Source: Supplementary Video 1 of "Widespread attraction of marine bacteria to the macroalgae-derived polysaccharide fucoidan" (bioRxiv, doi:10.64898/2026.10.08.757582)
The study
The authors use microfluidic assays to measure how motile marine bacteria behave in, and grow with, fucoidan, a large sulfated polysaccharide released by brown macroalgae.

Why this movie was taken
It follows the response over time in a three-inlet gradient generator. Pseudoalteromonas sp. ASV16 was exposed to the high concentration, 1 mg/mL, of purified fucoidan from Fucus vesiculosus. Three streams (fucoidan in artificial seawater, bacteria in artificial seawater, artificial seawater alone; widths 4:1:4) flow side by side, with bacteria in the middle. The flow is then stopped and fucoidan diffuses across the channel. Imaging was phase contrast, 10x, 1 frame per second for 10 min. The movie is a plot of detected positions: each black dot is one bacterium; fucoidan is not shown. Axes are in mm (X 0 to 1; Y, across the channel, 0 at the top to 0.9). The paper describes fucoidan as entering by the top inlet; the movie itself does not label the side. The printed clock runs from 000s to 600s.

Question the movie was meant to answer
Does the distribution of bacteria across the channel change after the flow stops, and if so, where, when and for how long?

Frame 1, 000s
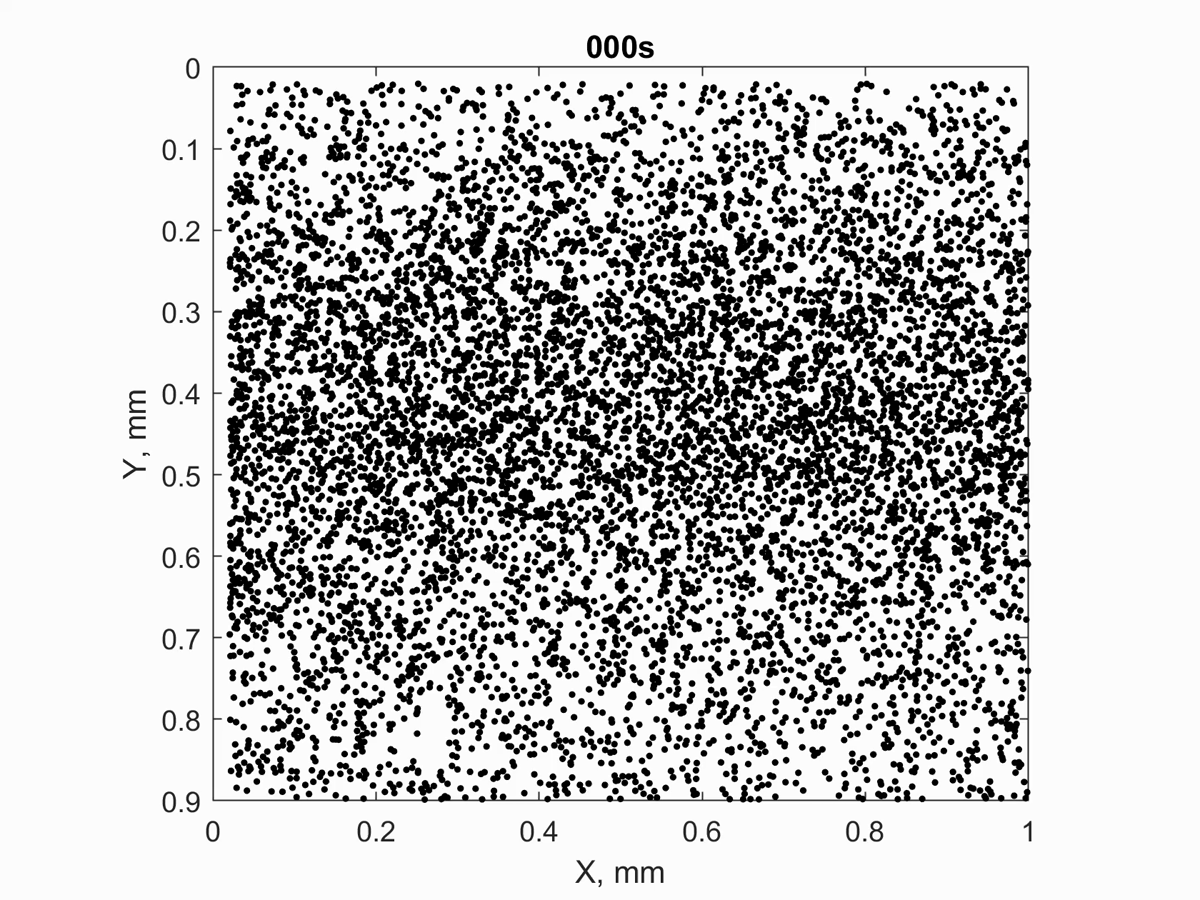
Pseudoalteromonas sp. ASV16 is a motile marine bacterium, and the assay asks whether its cells swim toward fucoidan, away from it, or simply spread. Bacteria in this genus typically swim with a polar flagellum, and in chemotactic bacteria generally, receptors compare attractant levels over time and bias reorientation so that favourable runs last longer. Polysaccharides are thought to need transport into the periplasm before they can be sensed, yet this same strain responded more strongly to the largest laminarin fraction than to smaller ones (PMC10700628), so the cue here could be large pieces of the polymer, smaller fragments or associated molecules. Flow keeps the three streams side by side; once it stops, fucoidan should diffuse slowly as a large polymer, leaving a gradient that fast swimmers can explore within seconds to minutes.

At clock zero the population is still centred near its inlet stream, densest at about 0.25 to 0.52 mm across the channel and thinning toward both sides. The 4:1:4 layout predicts a band only about 0.1 mm wide, yet cells already reach both sides, so they have probably begun swimming out, perhaps with some mixing as flow stopped. The flank on the presumed fucoidan side already holds cells about 30% more densely than the other, most clearly between 0.2 and 0.4 mm. One frame cannot separate early attraction, which could begin while the streams still touch, from an off-centre stream. No layer has formed at either wall, making this the baseline.

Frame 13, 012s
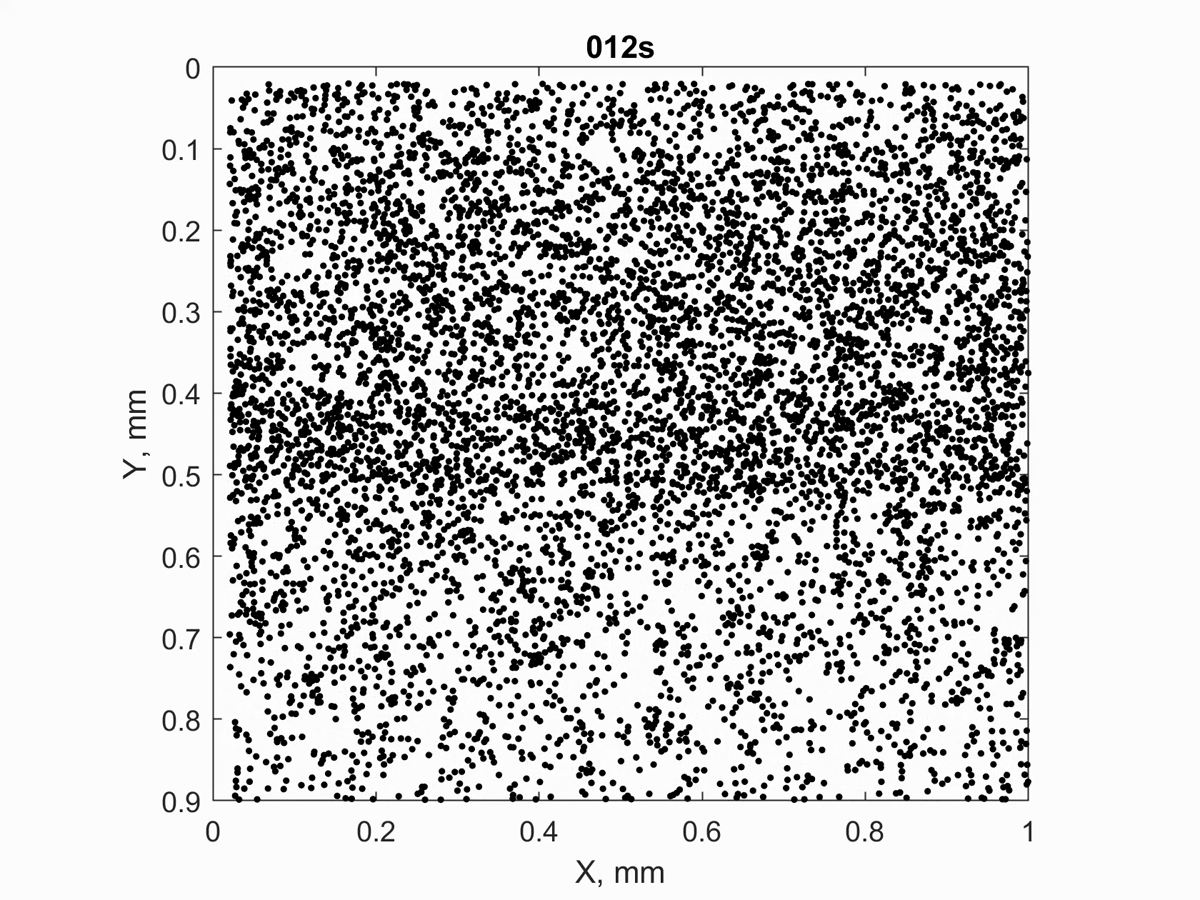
The population is redistributing toward the presumed fucoidan side within seconds, most simply read as positive chemotaxis. Cells fill the region from 0.02 to 0.25 mm while the far half thins, leaving a fairly sharp drop near 0.52 mm that emerges within the first few seconds. Undirected swimming should have filled both flanks, and a sideways slide of the fluid should have carried the dense band along, yet cells remain concentrated at about 0.4 to 0.52 mm. This makes early attraction a likelier explanation for the initial asymmetry.

Fucoidan itself has probably diffused only tens of micrometres, so its steepest gradient should still lie near the old stream boundary. Cells there probably lengthen runs up the gradient; once inside the more uniform fucoidan, they probably disperse with less directional bias. The remaining band may combine cells arriving from the far side with weakly motile cells. Smaller co-diffusing molecules could extend the cue farther. No distinct wall layer has formed.

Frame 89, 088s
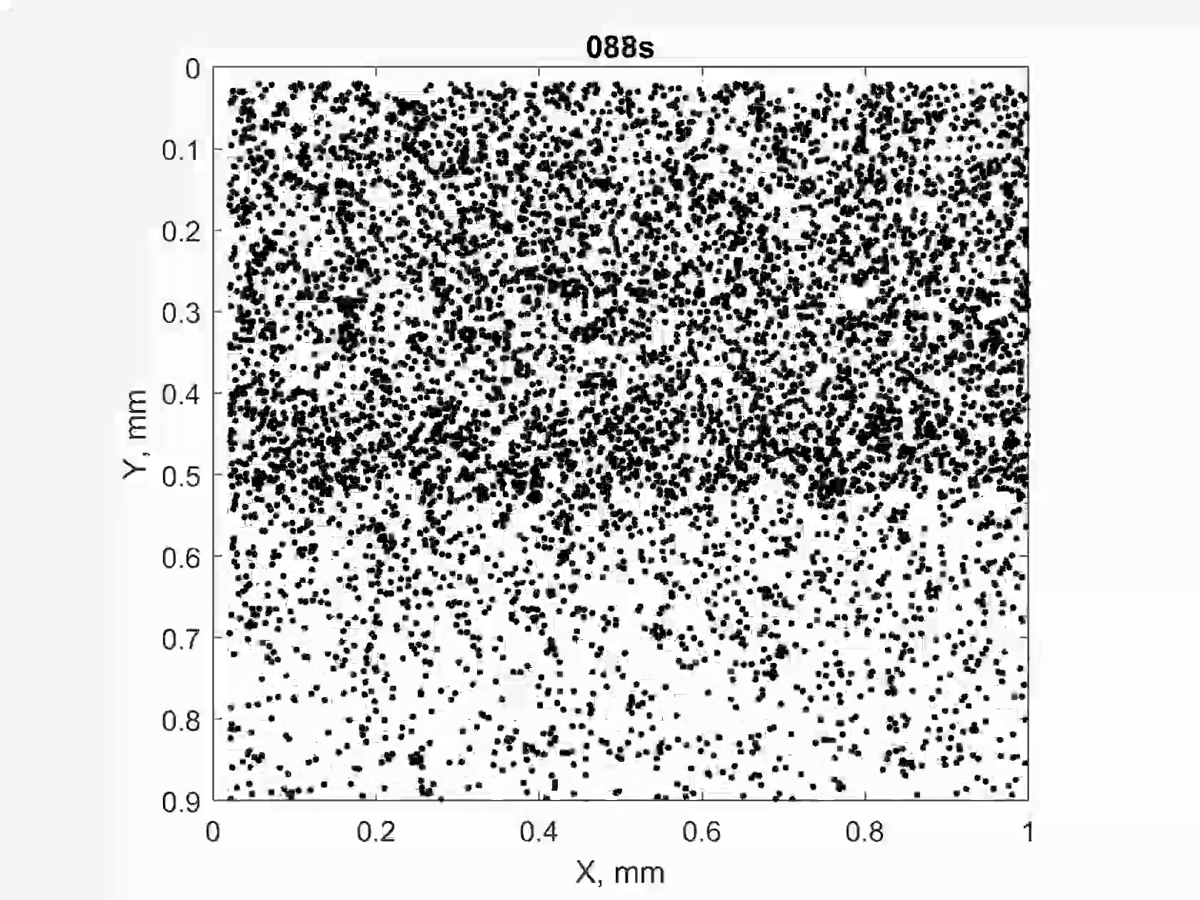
The swimmers' bias reaches its peak in this interval. The first cells to leave the stream keep going until they reach the presumed fucoidan side: the 0.08 mm nearest that edge roughly doubles in density from clock zero, peaks at about 33 s, and thins a little afterwards. For a time the outer part of this flank is denser than the zone at 0.35 to 0.4 mm that the swimmers have just crossed, as a rush of biased cells leaving the stream would produce. The far side meanwhile keeps emptying, most clearly beyond 0.7 mm, and by 88 s the near flank is about 2.8 times as dense as the far one, against 1.9 times at 12 s. Random swimming would have begun to even out the two sides, so an upward bias is probably still operating.

The near flank as a whole gains little after 12 s, while about a tenth of the plotted cells disappear. Some may have passed into the strip within 0.02 mm of the near edge, where none are plotted, or out of focus.

The band at about 0.42 to 0.52 mm now looks largely like a separate population. Close to half of its cells stay within about 12 µm over 2 s, against roughly 15 to 30% elsewhere, and its width matches the 0.1 mm inlet stream. These are probably mostly non-swimming cells, which Brownian motion would barely spread in this time. The earlier reading of this band as partly chemotactic arrivals is therefore weakened; the swimmers outside it report the response.

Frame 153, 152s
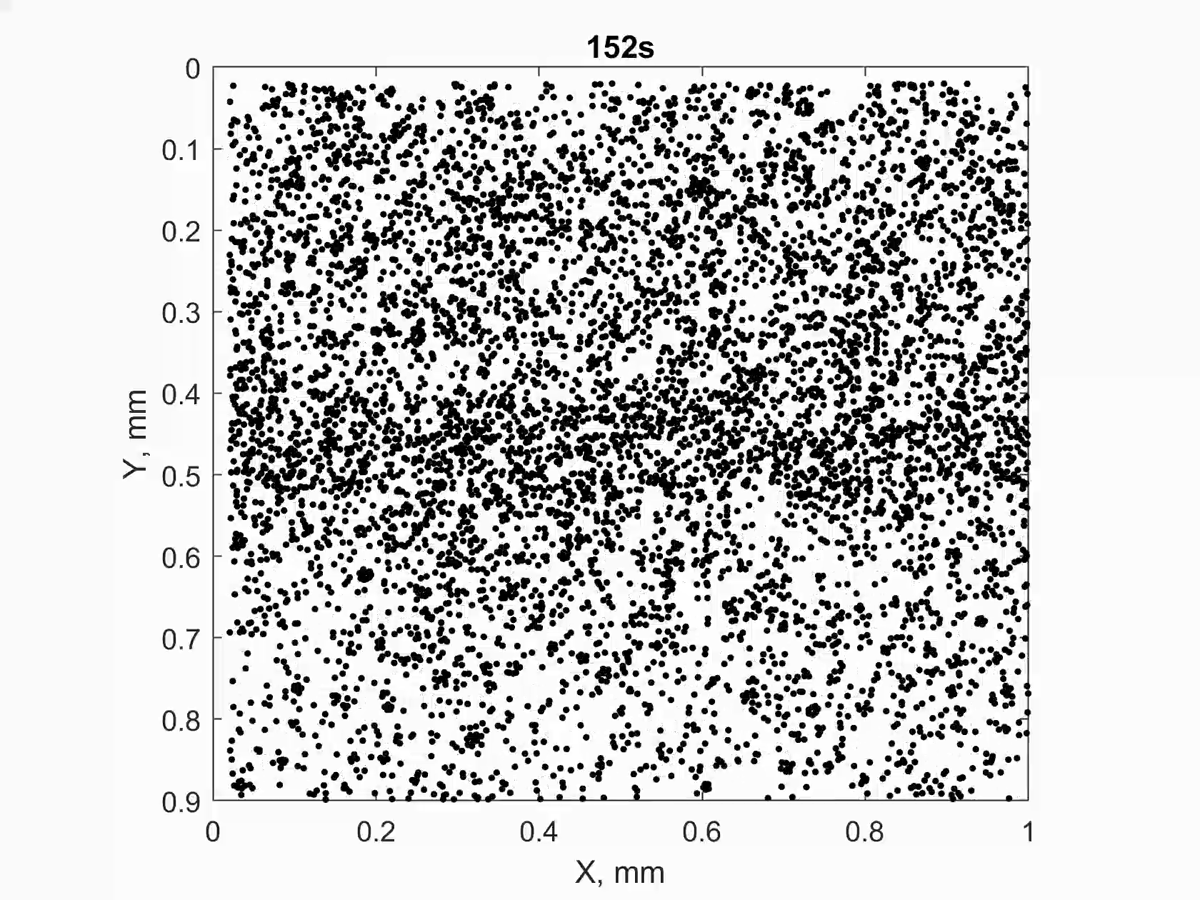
The swimmers' bias toward the presumed fucoidan side has passed its peak, and the population is relaxing back across the channel. The relaxation begins almost at once, at about 90 s: the near flank is 2.8 times as dense as the far one at 88 s, about 2.4 times at 108 s and about 1.6 times at 152 s. Cells first fill the region from 0.55 to 0.7 mm and then the far side beyond it, while the side nearest the presumed fucoidan inlet thins most strongly at its outer edge and the sharp drop near 0.52 mm blurs. The near side still holds more cells, so the response has faded rather than reversed.

As the gradient softens, a run up it probably brings too small a rise in signal to outweigh random reorientation, and undirected swimming could spread cells this far in about a minute. Intact fucoidan would probably not have evened out across the channel yet, so a smaller co-diffusing cue or receptor adaptation may contribute. Alternatively, the spreading cue may be drawing the occupied zone outward.

The central band persists at about 0.4 to 0.53 mm while swimmers redistribute around it, supporting its reading as largely non-swimming cells.

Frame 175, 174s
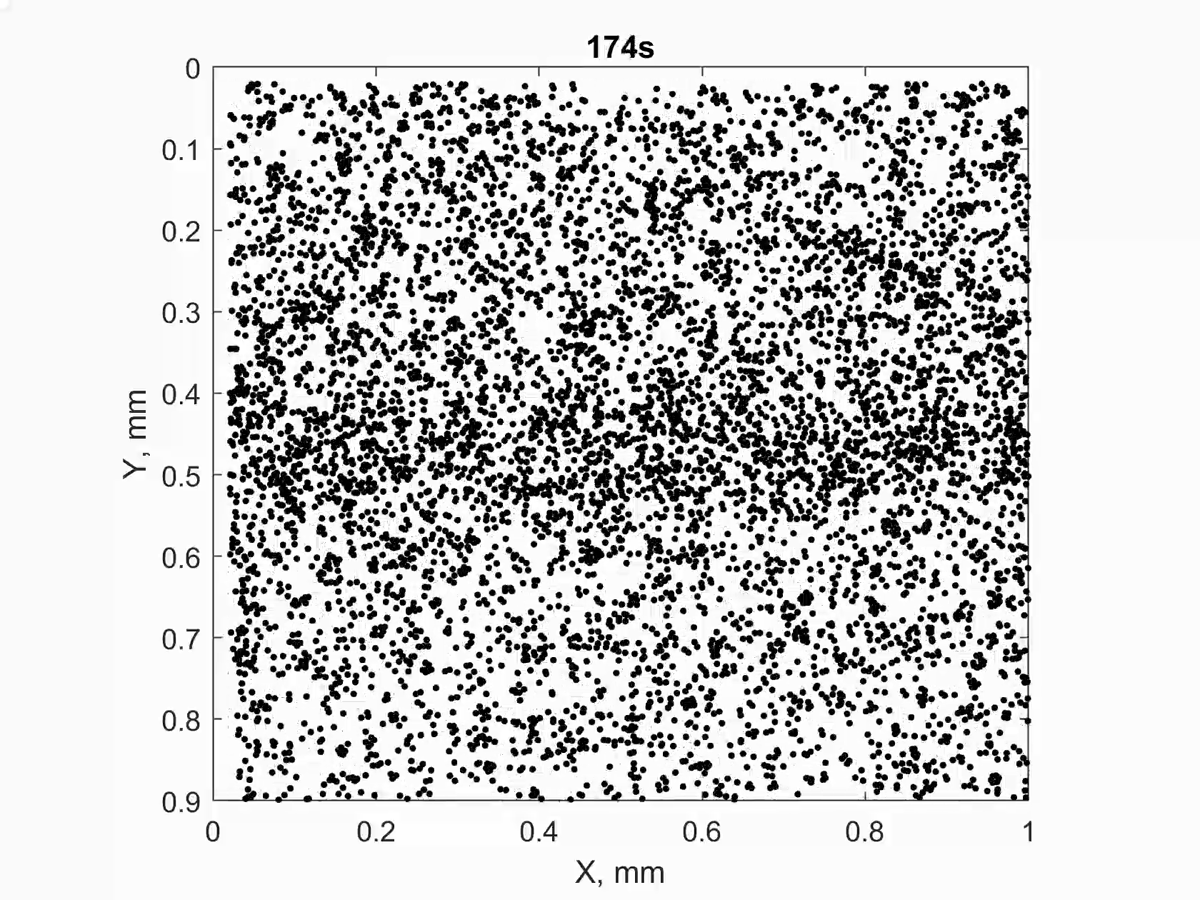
The swimmers continue to relax slowly across the channel, with no new directional response. The far side beyond about 0.7 mm gains cells modestly and the side nearest the presumed fucoidan inlet thins slightly, so the two flanks are more alike, though the near side remains fuller. This gradual filling, without a moving front, fits random swimming that now largely outweighs a weakened upward bias. Swimming bacteria typically spread over several tenths of a millimetre in one to a few minutes, so active repulsion is not needed to explain it.

The remaining imbalance could reflect a weak residual gradient or simply incomplete mixing. Outward spread of the cue, by lessening the advantage of the near side, would look similar because fucoidan is not shown.

The central band persists at about 0.4 to 0.53 mm, as expected if many of its cells do not swim. Neither wall gathers a distinct layer, so there is still no sign of lasting accumulation at the presumed source side.

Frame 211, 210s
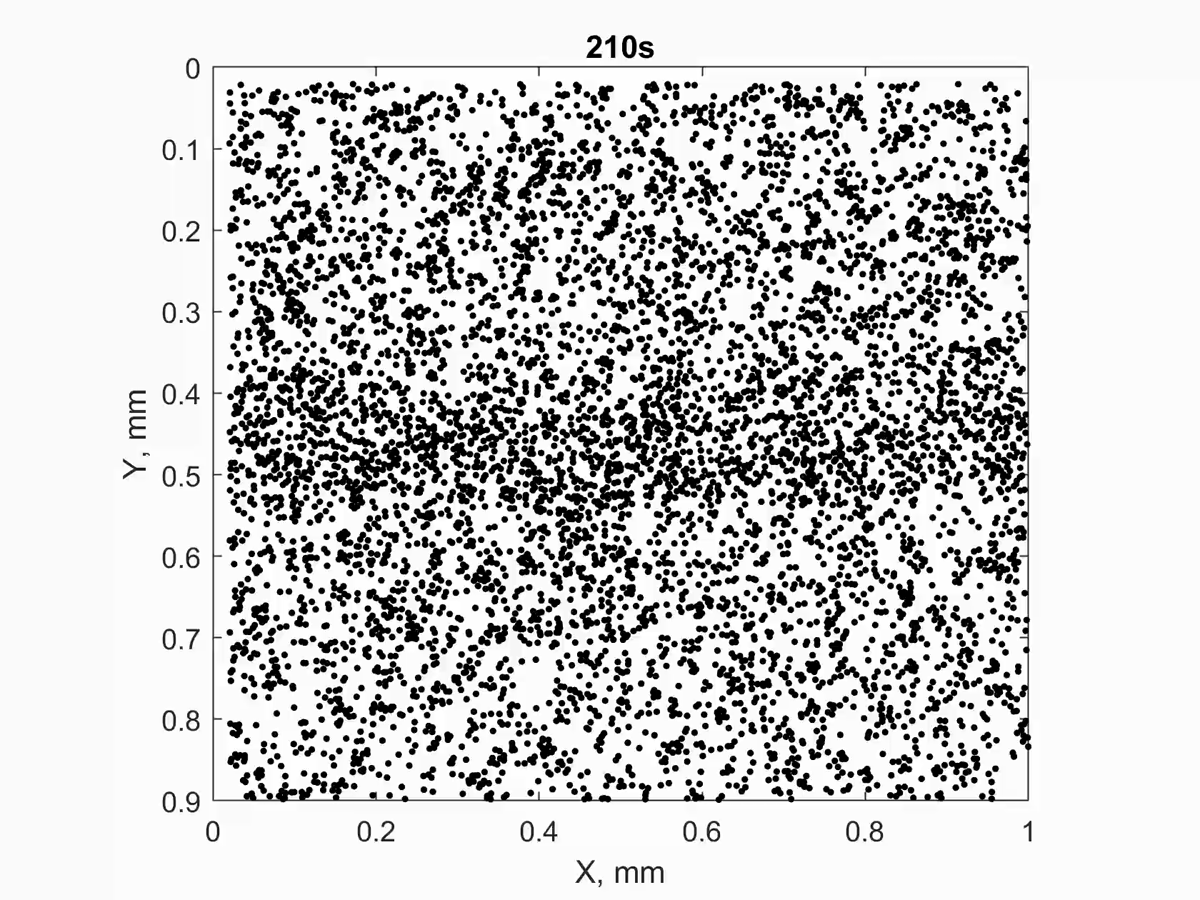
The swimmers are now nearly balanced between the two sides, so little upward bias seems to remain. The far side from 0.55 mm outward keeps filling gradually while the presumed fucoidan side thins slightly, leaving the near flank only about 10% denser than the far one. The fact that the far side continues to catch up weakens the idea that a residual gradient was maintaining the earlier imbalance; incomplete mixing now explains more of it.

The timing hints at the cue but does not settle it. An intact polymer would probably have spread only about 0.1 mm by now, leaving a gradient near mid-channel, whereas small molecules could have crossed several tenths of a millimetre and largely lost their gradient. A small cue accompanying fucoidan therefore fits the fading response. Against that, this strain was drawn more strongly to the largest laminarin fraction than to smaller ones (PMC10700628), so polymer sensing that fades through receptor saturation, adaptation or uptake of the cue remains possible.

The band at about 0.4 to 0.53 mm persists despite this mixing, again pointing to many non-swimming cells.

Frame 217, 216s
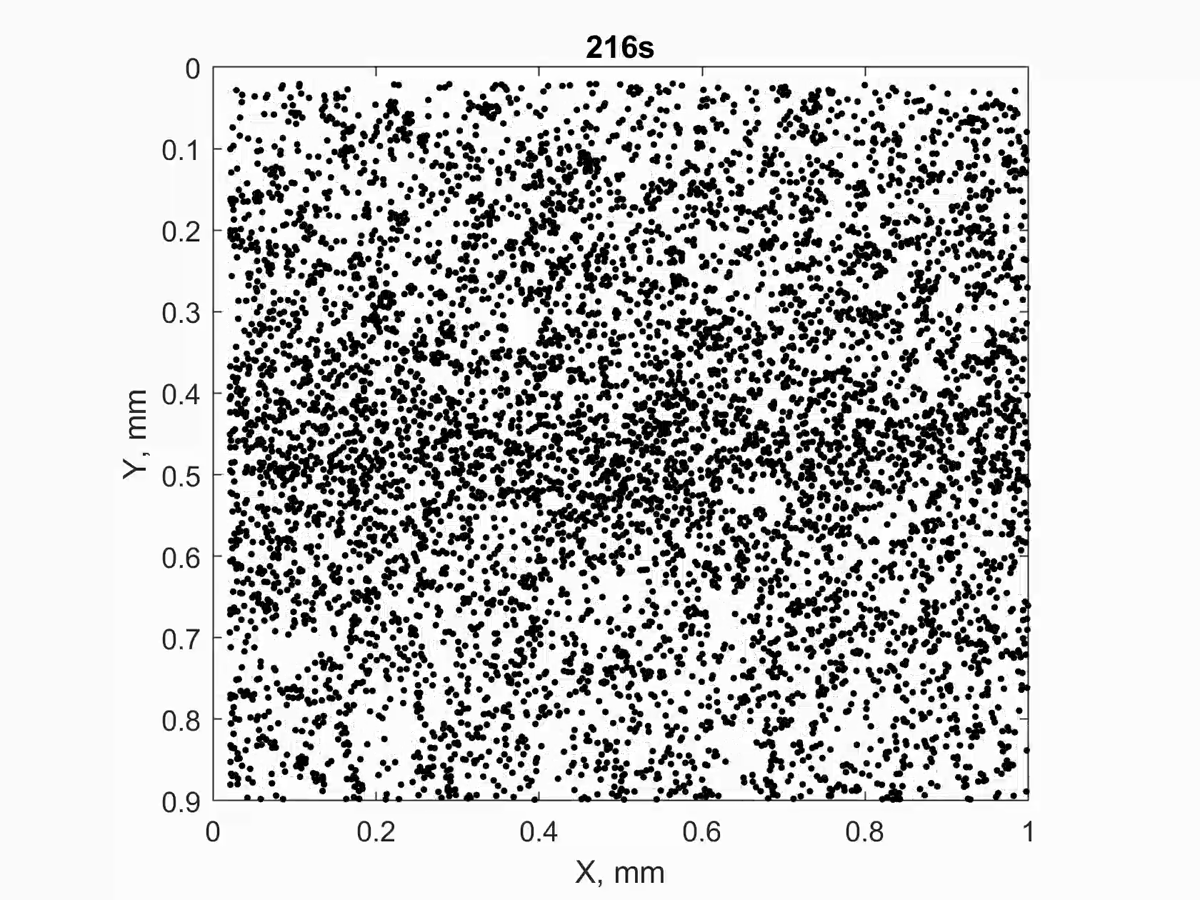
The population holds a near-steady distribution over these six seconds: the two flanks are almost balanced, with no renewed drift toward the presumed fucoidan side or away from it. Each flank is graded rather than uniform, falling by roughly a third from beside the central band to its outer edge. Small clusters and gaps, such as those in the far half between 0.55 and 0.75 mm, form and vanish within about two seconds. That is what independently swimming cells would produce by chance, so these patches are not evidence of local attraction or repulsion.

The central excess persists at about 0.4 to 0.54 mm, but its dense patches also rearrange and its far edge is uneven. Around this time nearly half of its cells stay within about 12 µm over 2 s, and the pattern then blurs in place over tens of seconds, as free non-swimming cells jiggling by Brownian motion would do. Only about one in six holds one exact spot for 40 s, so firm attachment can explain only a minority of the band. Swimmers crossing this zone account for much of the remaining turnover.

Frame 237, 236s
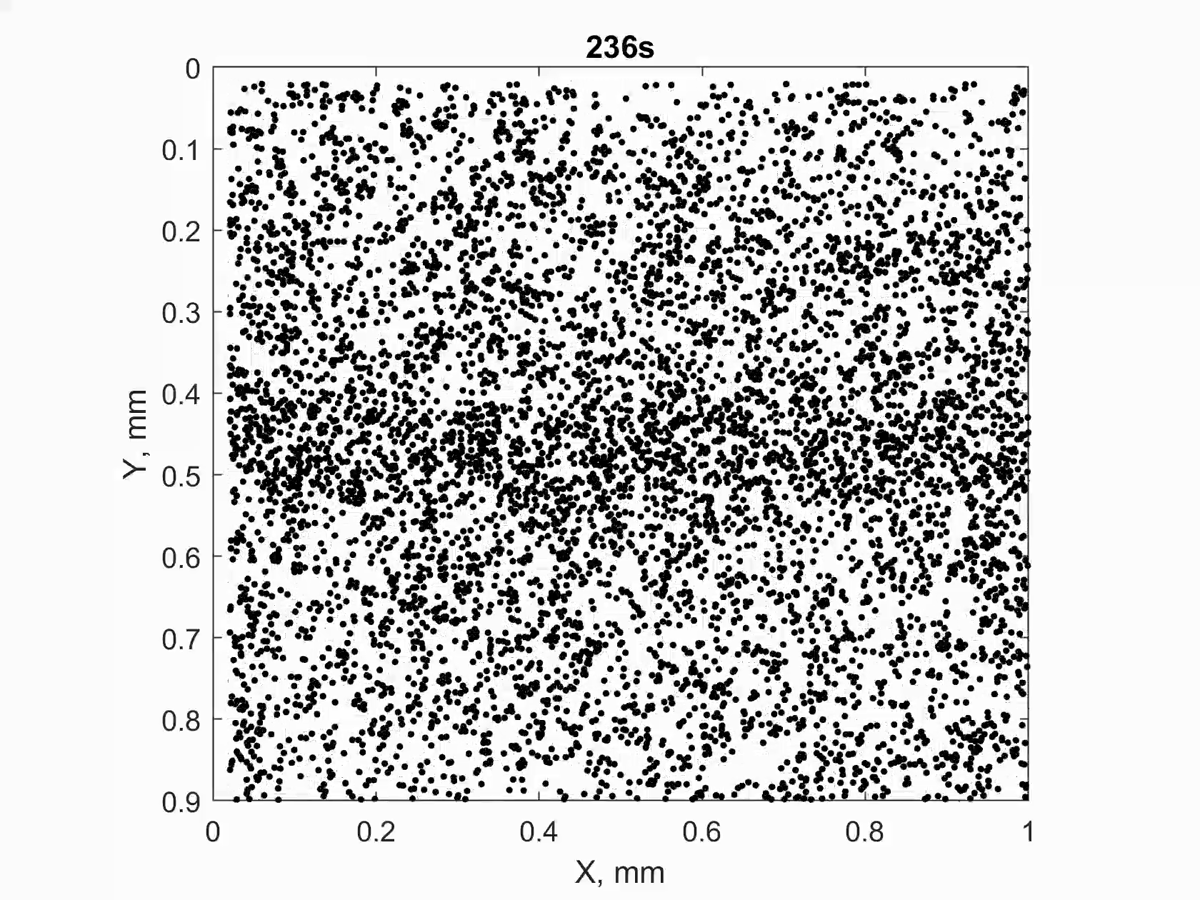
The swimmers show no new directional response over these 20 seconds. The last of the relaxation continues: the side nearest the presumed fucoidan inlet thins by a further 5% or so, leaving the flanks within several percent of each other, while local patches and gaps come and go. That is what mostly undirected swimming would do as mixing nears completion, so any remaining attraction toward the presumed fucoidan side is weak.

The central excess still sits at about 0.4 to 0.53 mm, with no clear broadening or shift. Motile marine bacteria commonly swim at tens of micrometres per second, fast enough to leave a band this narrow within seconds, so its persistence favours a core of non-swimming or very weakly motile cells left from the inlet stream. Brownian motion would spread such cells only about 10 to 20 µm over the whole recording so far. Swimmers held at a preferred intermediate cue level are a less likely alternative, because the band has not moved as the cue spread.

